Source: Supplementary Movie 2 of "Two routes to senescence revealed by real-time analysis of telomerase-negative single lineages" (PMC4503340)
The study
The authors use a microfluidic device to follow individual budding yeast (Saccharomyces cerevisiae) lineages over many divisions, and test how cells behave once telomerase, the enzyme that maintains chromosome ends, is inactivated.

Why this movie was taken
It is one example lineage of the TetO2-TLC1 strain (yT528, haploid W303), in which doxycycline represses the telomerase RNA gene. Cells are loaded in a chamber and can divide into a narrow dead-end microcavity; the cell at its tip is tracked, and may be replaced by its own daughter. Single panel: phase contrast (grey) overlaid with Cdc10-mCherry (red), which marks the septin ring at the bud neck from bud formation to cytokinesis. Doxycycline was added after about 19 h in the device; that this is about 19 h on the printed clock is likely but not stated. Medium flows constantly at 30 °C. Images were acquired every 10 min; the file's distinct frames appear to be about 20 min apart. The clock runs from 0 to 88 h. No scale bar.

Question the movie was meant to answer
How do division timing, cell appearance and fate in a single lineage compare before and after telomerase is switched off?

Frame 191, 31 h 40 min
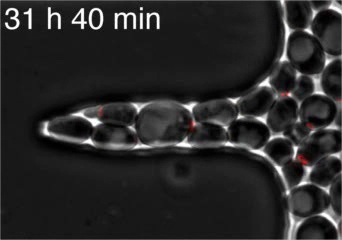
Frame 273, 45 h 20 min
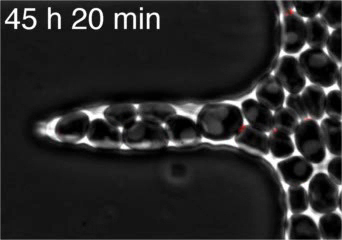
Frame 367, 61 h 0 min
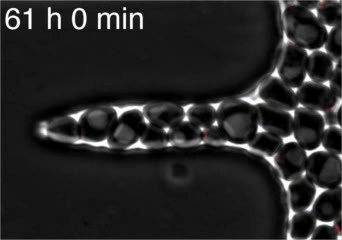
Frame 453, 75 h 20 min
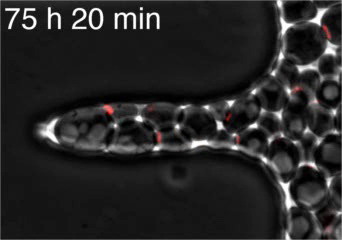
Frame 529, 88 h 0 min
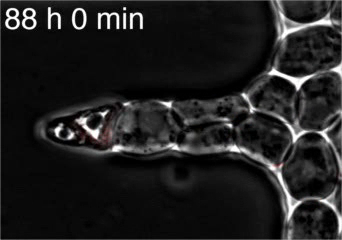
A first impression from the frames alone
The enlarging arrested cell appears to push the cavity walls apart, and the walls partly relax after she dies. Frames: the cavity around the tip cell is clearly wider at 82 h 50 min and 85 h 20 min than at 0 or 61 h, with walls bowed around her. At 88 h, with only a shrunken remnant there, the tip looks narrower again. Established: walled cells confined in elastomer can build growth-induced pressure and deform it, and compression can itself alter yeast cycle progression. Inference: arrest plus continued growth turns the cell into a pressure source, which may contribute to her slow cycle, her neighbours' rectangular shapes and her collapse. It is a possible confounder for fate at the tip. Apparent width could also include phase halo changes.

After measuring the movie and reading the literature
Swollen senescent yeast bulges its rubber trap
In three of three movies of yeast lacking telomerase, and not in the one healthy control, swollen cells pushed the silicone trap walls outward, and the walls fell most of the way back when the big cell collapsed (two movies) or slid away (one).

What cannot be tested here comes first: there is no pressure calibration, no z-stack and no comparison of narrow with open traps. So the force, the way the wall gives, and any effect on cell fate stay untested.

What is seen is clear. In 3 of 3 telomerase-off movies, one cavity each, swollen cells push the cavity walls outward; in the 1 telomerase-positive movie the walls stay put. In the main movie, width 60 px from the tip was 48.3 px empty and 43.5±1.7 packed with small cells, and reached 69.6 around the giant tip cell. The upper wall moved about 14 px and the lower about 8 px relative to a fixed mark. Between frames 519 and 520 the cell became a shrunken remnant and width fell from 63.8 to 52.9 px. At 45-90 px from the tip, 59-83% of the bulge was lost relative to the empty cavity, or 48-73% relative to the packed one.

Some measurements cut against a simple story. At 120 px the cavity widened after death, beside swollen neighbours. At 75 px width had begun to fall before visible collapse. In Movie 4 the bulge sits at a neighbour, while the tip cell's own part is not widened. In Movie 3 the wall narrowed as the giant cell slid toward the mouth, over an hour before it lysed. So fall-back came with collapse in 2 of 3 movies and with exit in 1 of 3. It marks unloading, not death.

Artefacts are unlikely. Thresholds agree in all four movies apart from the lowest one at some positions, the halo outside the wall moves as well, small cells make the cavity look narrower, and Movie 4 has steady background across its drop.

The simplest explanation is a growing, turgid walled cell pressing on elastomer. PMC11809470 uses such deformation of PDMS by confined yeast to measure pressure. Left over is the giant senescent cell and the sudden unloading. Bending, tilting on the bonded base or peeling cannot be separated; a straight line staying under the bulge fits the latter two.

That pressure slows the cycle is not supported in this one lineage: long-lived rings precede the fast bulge, swollen cells with bright rings lie in the open chamber, and consecutive long cycles depend on Mec1. A part in death is untested. Telomerase-positive giant cells were not available, so the link is to size, not to telomerase itself.

The paper does not discuss the walls in the text searched or the supplement. Fig 2b shows the widened cavity without comment; Figs 1, 3, 4 and 5 do not plot it. This is a useful caution for narrow traps, and a new case of a known kind.

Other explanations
1. Halo, focus or display scaling as main cause (about 3%). For: background steps at frame 520 in the main movie and declines in Movie 3; halo fades and a double contour appears at the bulge. Against: thresholds agree in all 4 movies, with the lowest one invalid at some Movie 4 positions; halo-to-halo distance also widens in Movies 3 and 4; background is steady at 31-32 in Movie 4 across the drop.
2. Wall tilting on its bonded base, or PDMS peeling from glass or roof, instead of in-plane bending (about 35%, may coexist). For: a straight line stays near the old lower wall under the bulge; residual width. Against peeling: quick return close to the old position. Not separable in one focal plane.
3. Drift or zoom (<1%): width is drift-free and the main movie is registered to a fixed mark.
4. Medium pressure or slow PDMS swelling (<3%): Movie 1 stable for 96 h; changes are local and reversible.
5. Mechanical pressure as primary cause of arrest (about 5%), or contributor to death (10-15%): see above.

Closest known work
PMC11809470 (passages opened) is the nearest: S. cerevisiae in a PDMS chamber (10:1, bonded to glass) deforms the elastic wall, calibrated at 8.2 µm per MPa, to measure growth-induced pressure. Same: organism, elastomer, walls pushed by confined growth. Left as new: giant senescent cells in an open-mouthed cavity, and loss of the bulge within one frame at collapse or exit.
Abstracts only: PMC6386581 (arrested yeast overgrow, cytoplasm dilutes), PMC8973578 (earlier yeast traps may impose spatial constraint and mechanical stress on large cells), PMC8502270 and PMC13168691 (single-lineage senescence).
PMC5022770 could not be opened; a lead from memory only.

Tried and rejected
First edge detector jumped onto the square mark and its y search saturated; rejected. Dark-halo tracker crashed, then lost the faded halo at peak in the main movie; replaced by kymographs and a fixed step above background. Threshold 12 fails at some positions in the main movie after frame 520 and at some in Movie 4. Width after frame 524 not used for recovery. The idea that wall fall-back marks death was rejected by Movie 3. No cell-area segmentation or pressure calibration. Movie 1 has a wider cavity and no giant cell, so it controls for time and medium, not for cell size or geometry. Top and bottom positions in Movies 1, 3 and 4 are not drift-corrected; only widths are used.

